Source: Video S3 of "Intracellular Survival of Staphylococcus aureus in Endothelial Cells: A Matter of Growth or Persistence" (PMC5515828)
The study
The authors infect cultured human endothelial cells (EA.hy926 line, derived from umbilical vein) with the methicillin-resistant S. aureus strain USA300 and follow the internalized bacteria and their host cells over days.

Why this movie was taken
It follows individual infected cells over time. Wild-type USA300 expressing GFP (green) was added to a confluent monolayer at a multiplicity of infection of 1; filming began 1 h after infection. Gentamicin (50 µg/mL) stayed in the medium to kill extracellular bacteria. Propidium iodide (red) marks DNA of dying, permeable cells; grey is transmitted light. GFP is a maximum-intensity Z projection, bright light a median projection. Single panel. The printed clock runs from 00:00:00 to 64:10:00 (about 25 min per frame over 155 frames; the methods say 20 min). Scale bar 50 µm.

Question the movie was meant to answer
What happens over time to the internalized bacteria, and to the cells that contain them?

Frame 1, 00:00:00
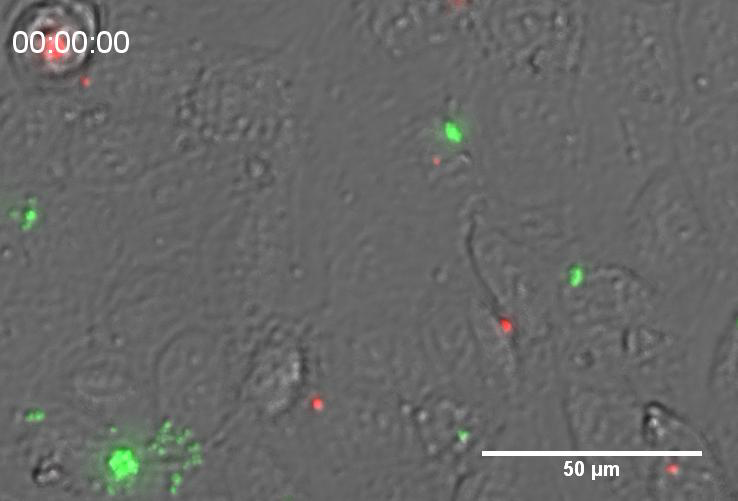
Human endothelial cells, which in a vessel form its thin, flat lining, make up a spread monolayer here, and wild-type USA300 has had an hour to enter them. In other work, *S. aureus* binds fibronectin, which bridges it to host integrins, and even these non-professional phagocytes engulf it into vacuoles that mature toward lysosomes. The bacteria may be killed there, persist, or replicate and damage the host with toxins. Because gentamicin penetrates host cells poorly, it should kill bacteria outside while largely sparing those inside, so the movie can follow both partners' fates.

At this point infection is sparse and uneven, as expected at a low multiplicity. Most cells carry no visible GFP bacteria, several sites hold a small clump, and one area holds a dense cluster about 6 µm wide beside many separate dots, probably within one or two heavily loaded cells. That load more likely reflects uptake of clumps than growth already achieved, though one frame cannot tell.

Most host cells remain flat and exclude propidium iodide, so their membranes are intact. One rounded cell has admitted the dye and is dying or dead. The other propidium iodide spots, only 2–3 µm across, are too small for intact nuclei; they are probably DNA-containing debris or dead bacteria.

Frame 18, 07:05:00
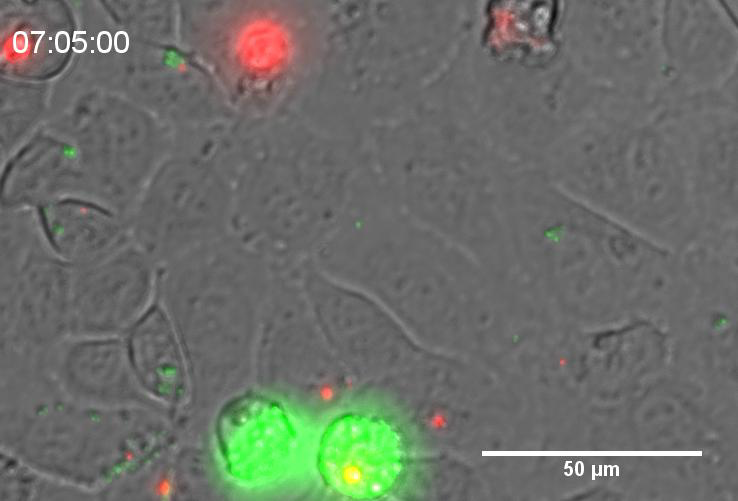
One small bacterial group has escaped control: a faint clump at the start stays small until about 03:20, becomes a dense mass by 04:35, and by 05:50 fills its host, which rounds up and blebs. Such a rise within 75 minutes points to rapid intracellular replication, though glare inflates the mass. A packed neighbour enters from below, its bacteria spreading from about half the cell at 05:50 to nearly all of it by 06:40. Gentamicin makes extracellular growth unlikely. The bacteria may have reached the cytosol, as cytotoxic strains do in epithelial cells (PMC8443034), or multiplied within vacuoles, as USA300-lineage strains do in umbilical-vein endothelium (PMC7714425); toxins and crowding then probably collapsed host adhesion. At 06:40 a compact propidium iodide spot appears inside the first host, separate from two loose specks, and it persists at 07:05, so the nucleus is probably taking up dye. The neighbour still excludes it.

The largest initial cluster instead dims and disperses into sparse dots by 02:30, supporting clumped uptake over prior growth and suggesting killing or redistribution. Other clumps persist or fade without expanding, in flat hosts. Starting load therefore did not predict outcome here. Two propidium iodide-positive cells drifting in from above carry no visible GFP, so their deaths cannot be tied to replication.

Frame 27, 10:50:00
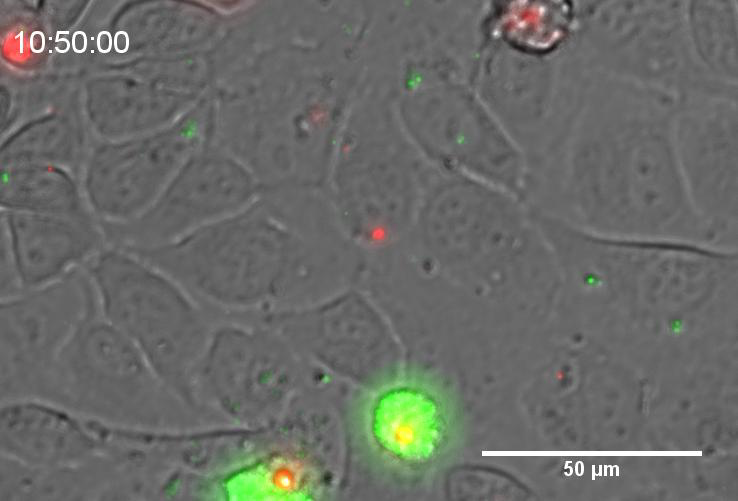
The endothelial cells packed with bacteria are now dying by membrane failure, after replication and rounding. In the packed neighbour, a compact body at the edge of the bacterial mass first takes up propidium iodide at 07:30 and brightens by 08:20. It is probably the host nucleus, condensed and pushed aside. The first host's dye spot, present since 06:40, travels with the bacterial mass for hours, as a compacted nucleus would, so that cell became permeable slightly earlier.

Neither bacterial mass expands further, and the first host's shrinks from about 19 to 16 µm. Gentamicin may now reach the bacteria through leaky membranes, or nutrients may be spent. GFP persists, but that does not prove viability. GFP specks beside the packed neighbour from 09:10 could be escaping bacteria, or clumps in nearby cells.

Most neighbouring cells stay flat and exclude dye while shifting position, and their small bacterial clumps show no outgrowth.

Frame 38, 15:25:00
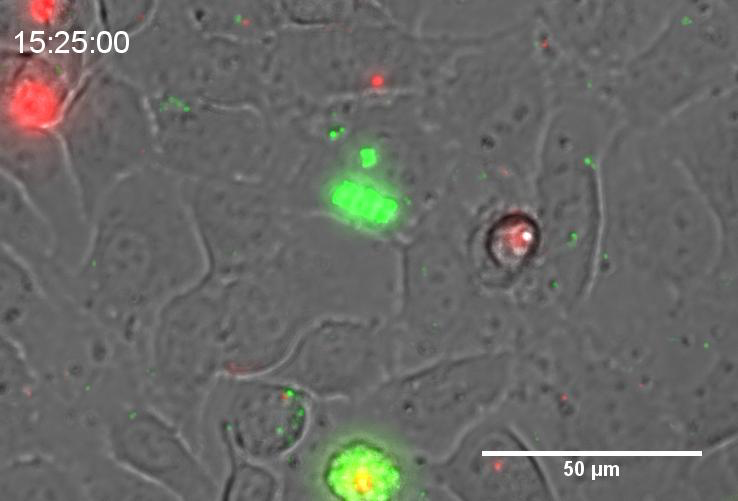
Another endothelial cell is losing control of its bacteria, about ten hours after the first outgrowth. One of two small GFP clumps, probably in the same moving host, travels inward and splits by 13:20. Paired 2–3 µm foci at 13:45 give way to a mass about 10 µm long by 14:35 and 15–16 µm by 15:25, with a smaller growing cluster beside it. If that track is right, the earlier lack of outgrowth in such clumps meant delay, not lasting containment. Escape from a vacuole could explain the switch, but USA300-lineage bacteria also multiply inside closed endothelial compartments (PMC7714425), and no marker here separates these. The surrounding cell remains flat, without nuclear propidium iodide, so growth again precedes visible host collapse.

The first packed cell stays permeable and its bacterial mass does not grow, consistent with arrest. Its packed neighbour leaves view by 11:15, so its later fate is unknown. Nearby, a granular cell holding several GFP clumps and dye-positive specks rounds partly.

A GFP-free, dye-positive body, already stained at 04:35, moves in, about 18 µm between 13:20 and 13:45. The cell outline around it is smooth at 12:55, ragged at 14:10 and stretched again by 15:00. A living endothelial cell is therefore probably carrying a corpse.

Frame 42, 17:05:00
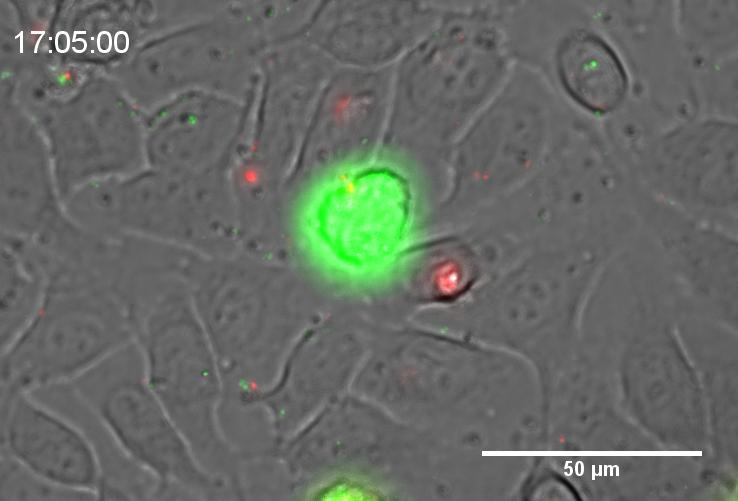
The second host whose outgrowth can be followed now fails about as fast as the first: its bacteria spread from half to nearly all of the cell while it rounds up. At 15:50 a curved cell edge lifts around the mass; by 16:15 the cell is round and packed, by 16:40 its margin is ragged, with a probable bleb, and by 17:05 the GFP-filled body is about 21–23 µm wide. Bacterial crowding and toxins probably break host adhesion and cytoskeleton. Two foci apparently inside the same cell stay small at 15:50, suggesting that release from containment happens compartment by compartment. Propidium iodide marks only a speck at the edge at 17:05, which could be early nuclear entry or debris.

Nearby, the cell carrying the long-stained, GFP-free body stretches into a spindle from 16:15, and the body moves with it. Engulfment of a corpse fits best, since endothelial cells can engulf dead cells (PMC5712531), though the body could lie on top. Another endothelial cell rounds smoothly by 17:05 although its few bacteria have not multiplied; division or early detachment could explain this.

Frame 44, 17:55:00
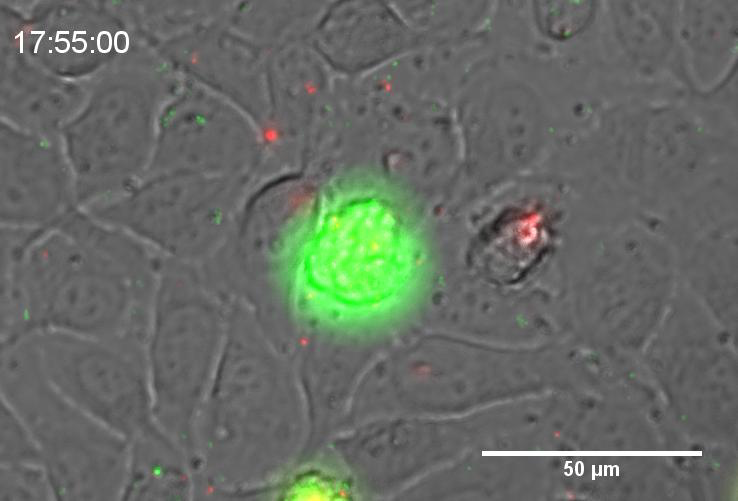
The second packed endothelial cell is probably starting to lose membrane integrity, with bacterial growth near its limit. Its GFP-filled body widens only slightly, to about 24–25 µm, far slower than the earlier outgrowth. Propidium iodide sits in one small patch at its margin until 17:30, then in several specks across the mass by 17:55. These could be dying bacteria or fragmented host DNA; no compact dye-filled nucleus is visible, so full permeability is unproven. A smooth, GFP-poor dome rises beside it at 17:55, either a large bleb or an adjacent cell lifting.

The spindle-shaped cell around the dye-positive body pulls away, rounds by 17:30 and becomes granular and ragged by 17:55, without visible GFP outgrowth. The dye moves to one edge. That body has been stained for more than 13 hours, so its dye does not report fresh death of the cell around it. The same cell looked ragged at 14:10 and spread again, so reversible blebbing, perhaps strain from bulky cargo, is likelier than membrane failure; stress from nearby toxins remains possible.

Most surrounding cells remain flat and keep rearranging.

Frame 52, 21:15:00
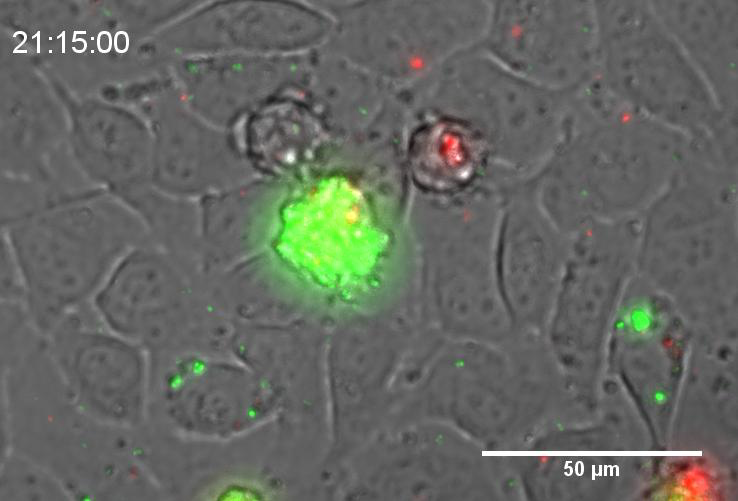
The second packed endothelial cell is now coming apart, and its bacteria have stopped spreading. The GFP mass stays about 25 µm wide, but its smooth outline turns lobed from 19:10 and sheds small clumps by 21:15, probably because host membrane no longer holds it. Propidium iodide stays patchy, mainly at one margin. Gentamicin reaching exposed bacteria could explain the arrest.

The dye-positive body beside it becomes a compact sphere and, at 19:35 to 20:00, lies inside the outline of a flat, spread cell, as an engulfed corpse would. Its carrier was therefore alive at that point. It rounds by 20:50 and turns ragged by 21:15. The dome noted at 17:55 was probably a neighbour's edge, since a flattened cell occupies that place afterwards. A neighbour on that side, perhaps the same one, also rounds and then blebs. Neither shows bacterial outgrowth, so leaked toxins may be stressing them; division is an alternative for the second.

The first packed cell sinks almost out of the field from 18:45 and resurfaces by 21:15. Another packed dead cell enters with mixed GFP and propidium iodide, and dye overtakes its GFP by 20:50. A spindle-shaped cell leaves its side carrying a GFP clump about 6 µm wide and dye-positive specks, possibly engulfed from that corpse; the clump has not expanded. A flat cell nearer the centre keeps several GFP clumps without expansion.

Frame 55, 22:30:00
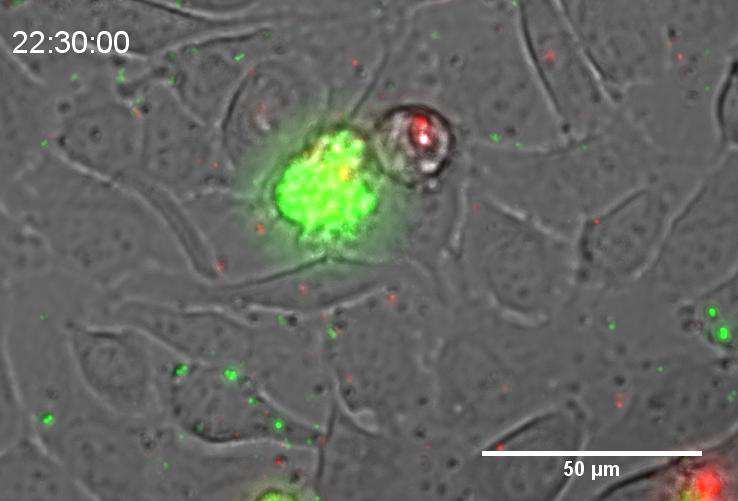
The bacteria in the second packed cell have stopped gaining ground, and what remains of their host behaves as a passive, deformable aggregate. The GFP mass draws into two lobes at 22:05 and is compact again by 22:30, about 23 µm wide, so this is reshaping, not growth. Propidium iodide stays patchy in it. Flat neighbours now reach its margin, probably closing the monolayer around or beneath it.

The two rounded neighbours diverge. The one holding the dye-positive body loses its ragged surface by 21:40, stays round, and becomes granular again by 22:30 as it presses against the mass. Propidium iodide stays in the compact body with a surrounding glow that does not follow the cell's outline, so this carrier cell is probably still intact; repeated switching between ragged and smooth surfaces suits a living, blebbing cell. The other stops blebbing, becomes a smooth dome at 22:05 and a faint flat outline by 22:30, with weak central dye. Re-spreading or swelling and lysis could explain this; no daughter pair appears, which weakens division.

GFP clumps in the flat cell below separate without expanding, so containment there continues.

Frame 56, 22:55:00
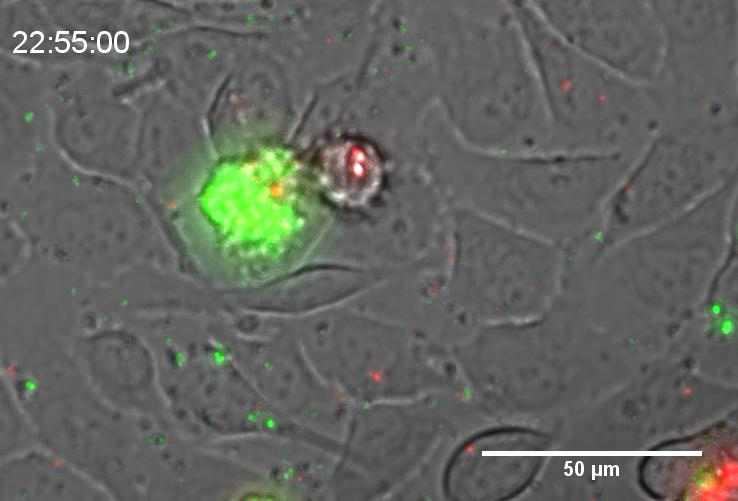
The second packed endothelial cell now behaves as a corpse that living neighbours can haul about. The bacterial mass and the rounded carrier with its dye-positive cargo shift together by about 16 µm, while the GFP clumps at the right edge barely move, so this is local transport rather than stage drift. The two are probably stuck together, and migrating flat cells probably carry or push them. The mass's newly angular side, where a neighbour's edge meets it, fits pulling. It stays near 23 µm wide, so bacterial growth remains arrested.

The carrier shrinks slightly, from about 17 to 15 µm, and becomes more ragged, as it has before. Its propidium iodide stays confined to two compact foci, consistent with condensed, perhaps fragmented, DNA of the engulfed corpse rather than staining of the carrier.

The faint neighbour with weak central dye keeps a flat outline, which modestly favours re-spreading over lysis. Near the lower edge, another endothelial cell rises into a smooth oval without visible GFP outgrowth; division or early detachment could explain it. Small clumps elsewhere still do not expand.

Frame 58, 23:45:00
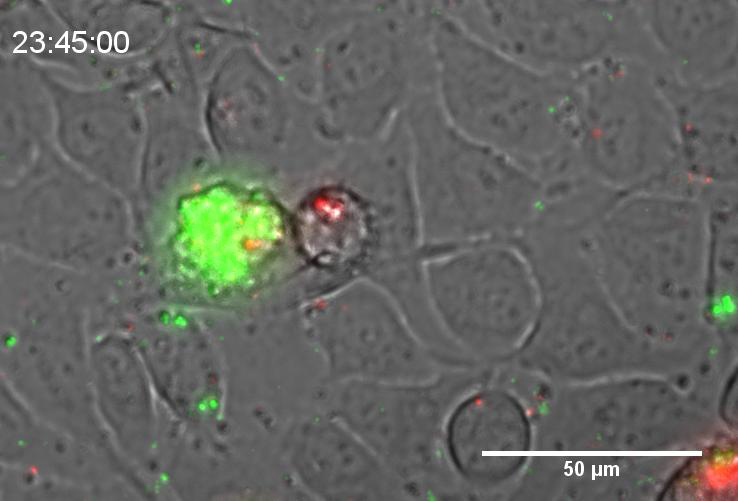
The second packed cell's remains keep being hauled, and the bacteria inside still do not expand. The GFP mass shifts about 9 µm and stays roughly 23–25 µm wide. The attached carrier with its dye-positive cargo moves farther, about 13 µm, swinging slightly around the mass as if on a hinge, so the two adhere without being rigidly fused. A spindle-shaped neighbour ends up beneath them, with a thin strand crossing to the carrier by 23:45, so it is probably carrying or tugging the pair.

The endothelial cell rising near the lower edge goes from oval to a smooth sphere about 18–20 µm across. With no blebs, GFP outgrowth or nuclear propidium iodide, mitotic rounding now looks likelier, but no daughters have appeared.

The flat cell below the mass draws in at 23:20, then looks flatter by 23:45; its GFP clumps regroup into two small sets at opposite ends, so they are redistributed, not multiplying. The neighbour with weak central dye stays flat and well outlined, further favouring re-spreading; its dye may be engulfed debris.

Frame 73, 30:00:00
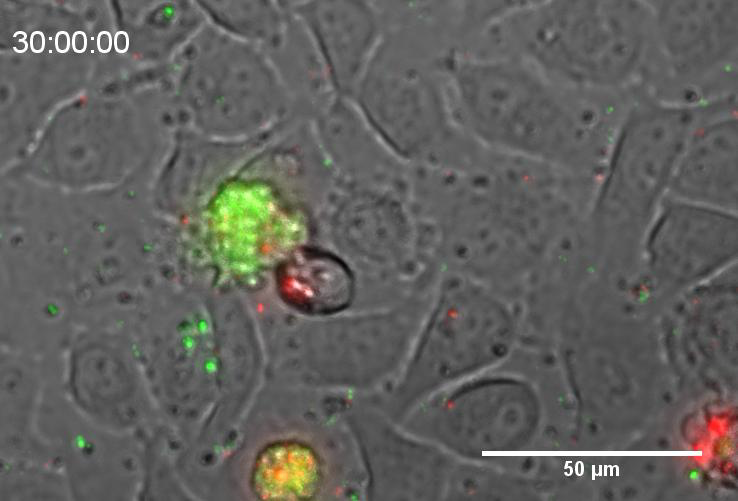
The bacteria in the second packed cell are now probably declining rather than merely arrested. The GFP mass loses its glare, becomes granular, and its bright core narrows, while its propidium iodide rises and a loose, GFP-poor fringe remains. Bleaching alone fits poorly because small clumps nearby stay bright; leakage of GFP from dying bacteria, perhaps after gentamicin entry, is a guess.

The first packed cell, which had slid to the field's margin, moves back into view about 14 µm wide. Its GFP was still saturating at 13:20, with a single compact dye spot; by 30:00 propidium iodide is mixed through the whole body and outshines the GFP. Twenty-four hours after it filled its host, this population is probably dying too, with host DNA adding to the dye.

The carrier swings around the second mass, smooth and round, its dye still confined to the cargo. The neighbour with weak central dye also rounds and flattens against the mass, so rounding alone does not mean death. The endothelial cell near the lower edge flattens by 25:50, rounds again at 29:10 and is flat by 30:00, with one visible nucleus and no daughters, so transient loss of adhesion fits better than mitosis.

The flat cell below still holds several GFP foci without outgrowth.

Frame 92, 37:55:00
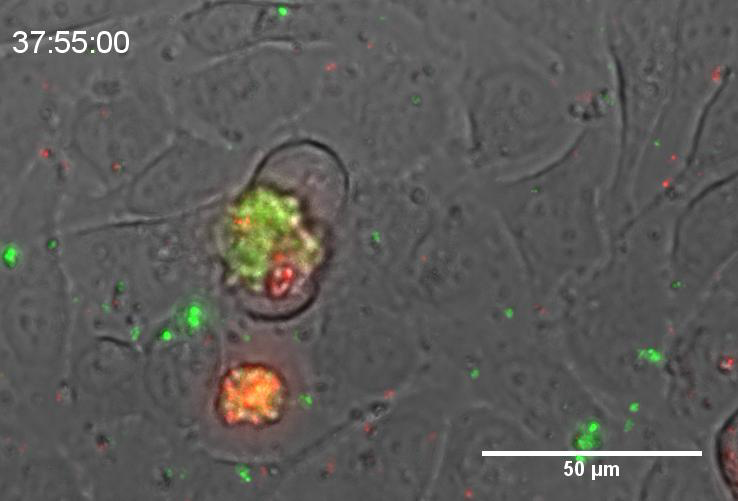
The bacteria in both packed cells keep declining, probably by dying and losing GFP through damaged envelopes. The first packed body stays about 14–15 µm wide while its signal shifts from mixed GFP and propidium iodide to mostly propidium iodide, largely by 34:10; this fits dye entering dead bacteria, though host DNA may contribute. The second mass dims and loses some of its loose fringe without expanding. Small clumps elsewhere stay bright, again arguing against simple bleaching.

The carrier proves to be alive. At 32:05 it is a sphere with a ring-like structure resembling an unstained nucleus beside its dye-positive cargo, and between 32:30 and 32:55 it spreads into a smooth crescent beneath the mass, as a corpse could not. Its cargo condenses into one compact, ring-like body. On the opposite side, the neighbour with weak central dye domes up at 32:05, flattens by 33:20, and rounds again, about 21 µm across, by 37:55. Both living cells appear to be spreading over or trying to engulf the remains, which is a guess.

The flat cell below narrows by 31:40; its GFP foci line up and regroup. One clump looks larger at 37:55, but merging explains that as well as growth. Most of the monolayer stays flat and excludes dye.

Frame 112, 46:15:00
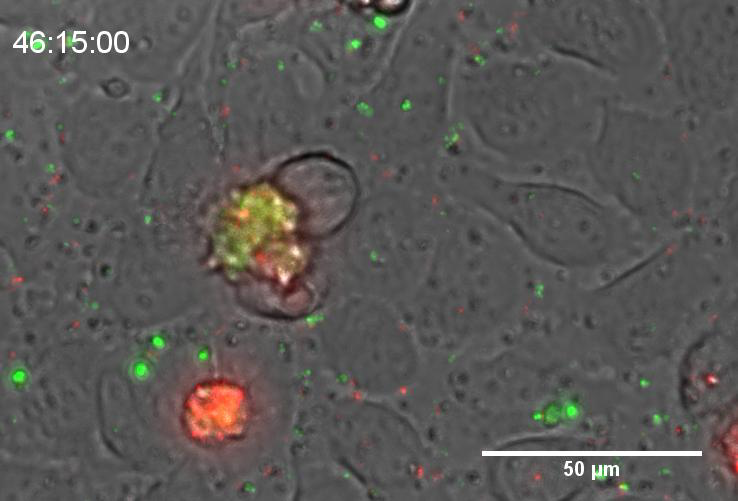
The bacteria in both packed cells keep declining, while bacteria in nearby flat cells stay contained. The first packed body remains about 15 µm wide, but propidium iodide replaces nearly all its GFP by 46:15. That fits dead bacteria with leaky envelopes losing GFP, with some dye probably on host DNA. The second mass loses GFP more slowly.

The carrier stays spread as a smooth crescent beneath the second mass, and its compact dye-positive cargo breaks up and fades after 42:05. Digestion of the engulfed corpse's DNA in the carrier's lysosomes would fit, though no marker shows this.

The GFP-free dome on the other side subsides by 40:50, when a smooth edge surrounds much of the aggregate, then rises again by 45:00 to about 19 µm. This reversibility shows a living neighbour that repeatedly rounds and spreads, perhaps while trying to engulf the remains, though it could simply lie on top of them.

The clump that looked larger at 37:55 separates into distinct foci, supporting merging over growth. Two foci cross the first packed body near 42:05, then move clear, so their contact was probably just overlap. They stay bright and do not expand.

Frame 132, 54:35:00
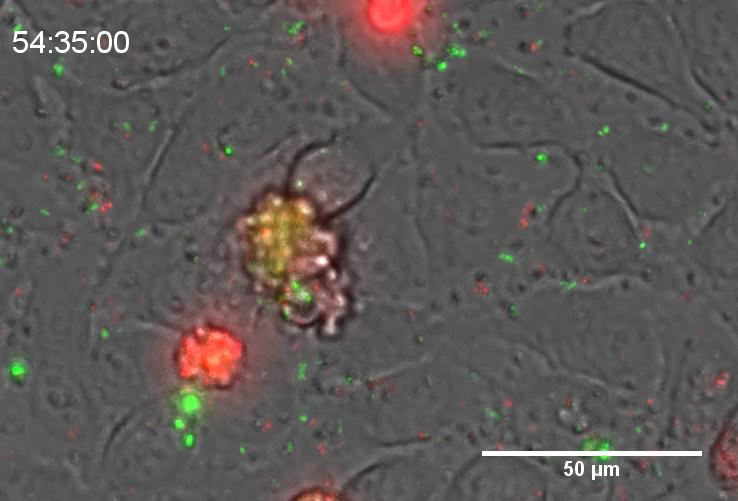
Bacteria in the packed cells look spent, while those in flat cells persist without outgrowth. The first packed body stays compact and almost wholly propidium iodide-positive, as expected of dead bacteria and exposed DNA. From about 50:25 it is brought toward the second mass, probably carried by migrating living cells. The nearby GFP foci meet it at about 51:15, slide along its margin and emerge on its far side by 54:35, still bright and without spreading, which supports overlap rather than infection from the corpse.

The second mass dims and its GFP-rich core narrows further. The carrier attached to it changes abruptly: a smooth crescent at 48:45, it is shrunken and ragged by 49:10, bears vesicle-like bulges from 50:00 and is a cluster of loose fragments by 54:35. Unlike its earlier ragged phases, it does not spread again. It is therefore probably dying, about a day after its attachment to the mass, though no GFP outgrowth precedes this; inherited toxins or the burden of engulfed debris are guesses. GFP specks over the fragments at 54:35 could belong to a cell passing beneath. The neighbouring dome flattens around the remains by 49:10 and rises again by 52:05, further evidence of a living cell.

Other dye-positive bodies enter from the edges; when they died is unknown. Most of the monolayer excludes dye.

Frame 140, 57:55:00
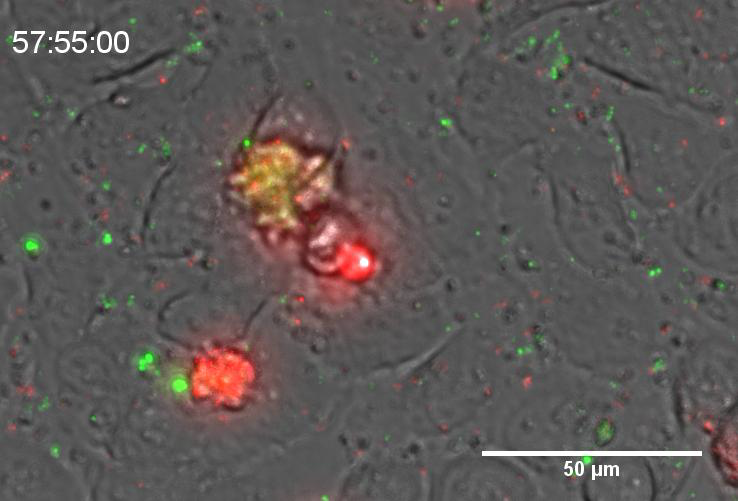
The carrier beside the second packed cell now loses its membrane barrier. A compact, refractile body about 8 µm across stands out of its fragments by 55:00 with almost no propidium iodide, stains faintly by 55:50 and strongly by 57:30 to 57:55, beside a rounded, dye-poor bulge. Gradual uptake over two to three hours fits a condensed nucleus, or a nucleus-bearing apoptotic fragment, whose membrane slowly becomes leaky. The earlier cargo's dye had already faded, so this new staining probably marks the carrier's own DNA. Its death thus follows hours of raggedness and bulging, with no GFP outgrowth before it.

The GFP specks over the fragments move off them, supporting passage beneath. The bright foci slide around the first packed body to its other flank and separate without expanding, so containment there persists. The neighbouring dome flattens and lifts again around 57:30, and most of the monolayer still excludes dye.

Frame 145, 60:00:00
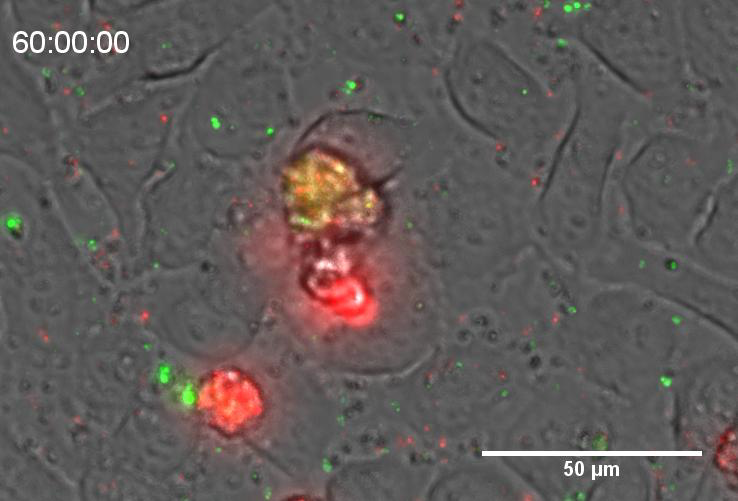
The carrier's newly leaky nucleus beside the second packed cell is now losing its compact form, as expected once a dead cell's nucleus is no longer sealed. Propidium iodide fills a round body about 8 µm across at 57:55, becomes two-lobed by 58:20 to 58:45, and forms a curved band roughly 12 µm long by 60:00. Chromatin swelling or nuclear fragmentation would fit; dye reaching an adjoining fragment is an alternative. The dye-poor bulge beside it persists. A faint, out-of-focus dye haze appears near the bacterial mass from 59:10, perhaps released DNA, but its source is unclear.

Living cells probably keep moving these remains: the second mass shifts about 11 µm, and broad, flat cell edges curve below and, by 60:00, above it, so a spread cell probably carries or partly wraps the aggregate. The mass looks rounder but does not expand. The bright foci beside the first packed body separate by 58:45 and regroup by 60:00 without outgrowth, so containment holds while their host rearranges.

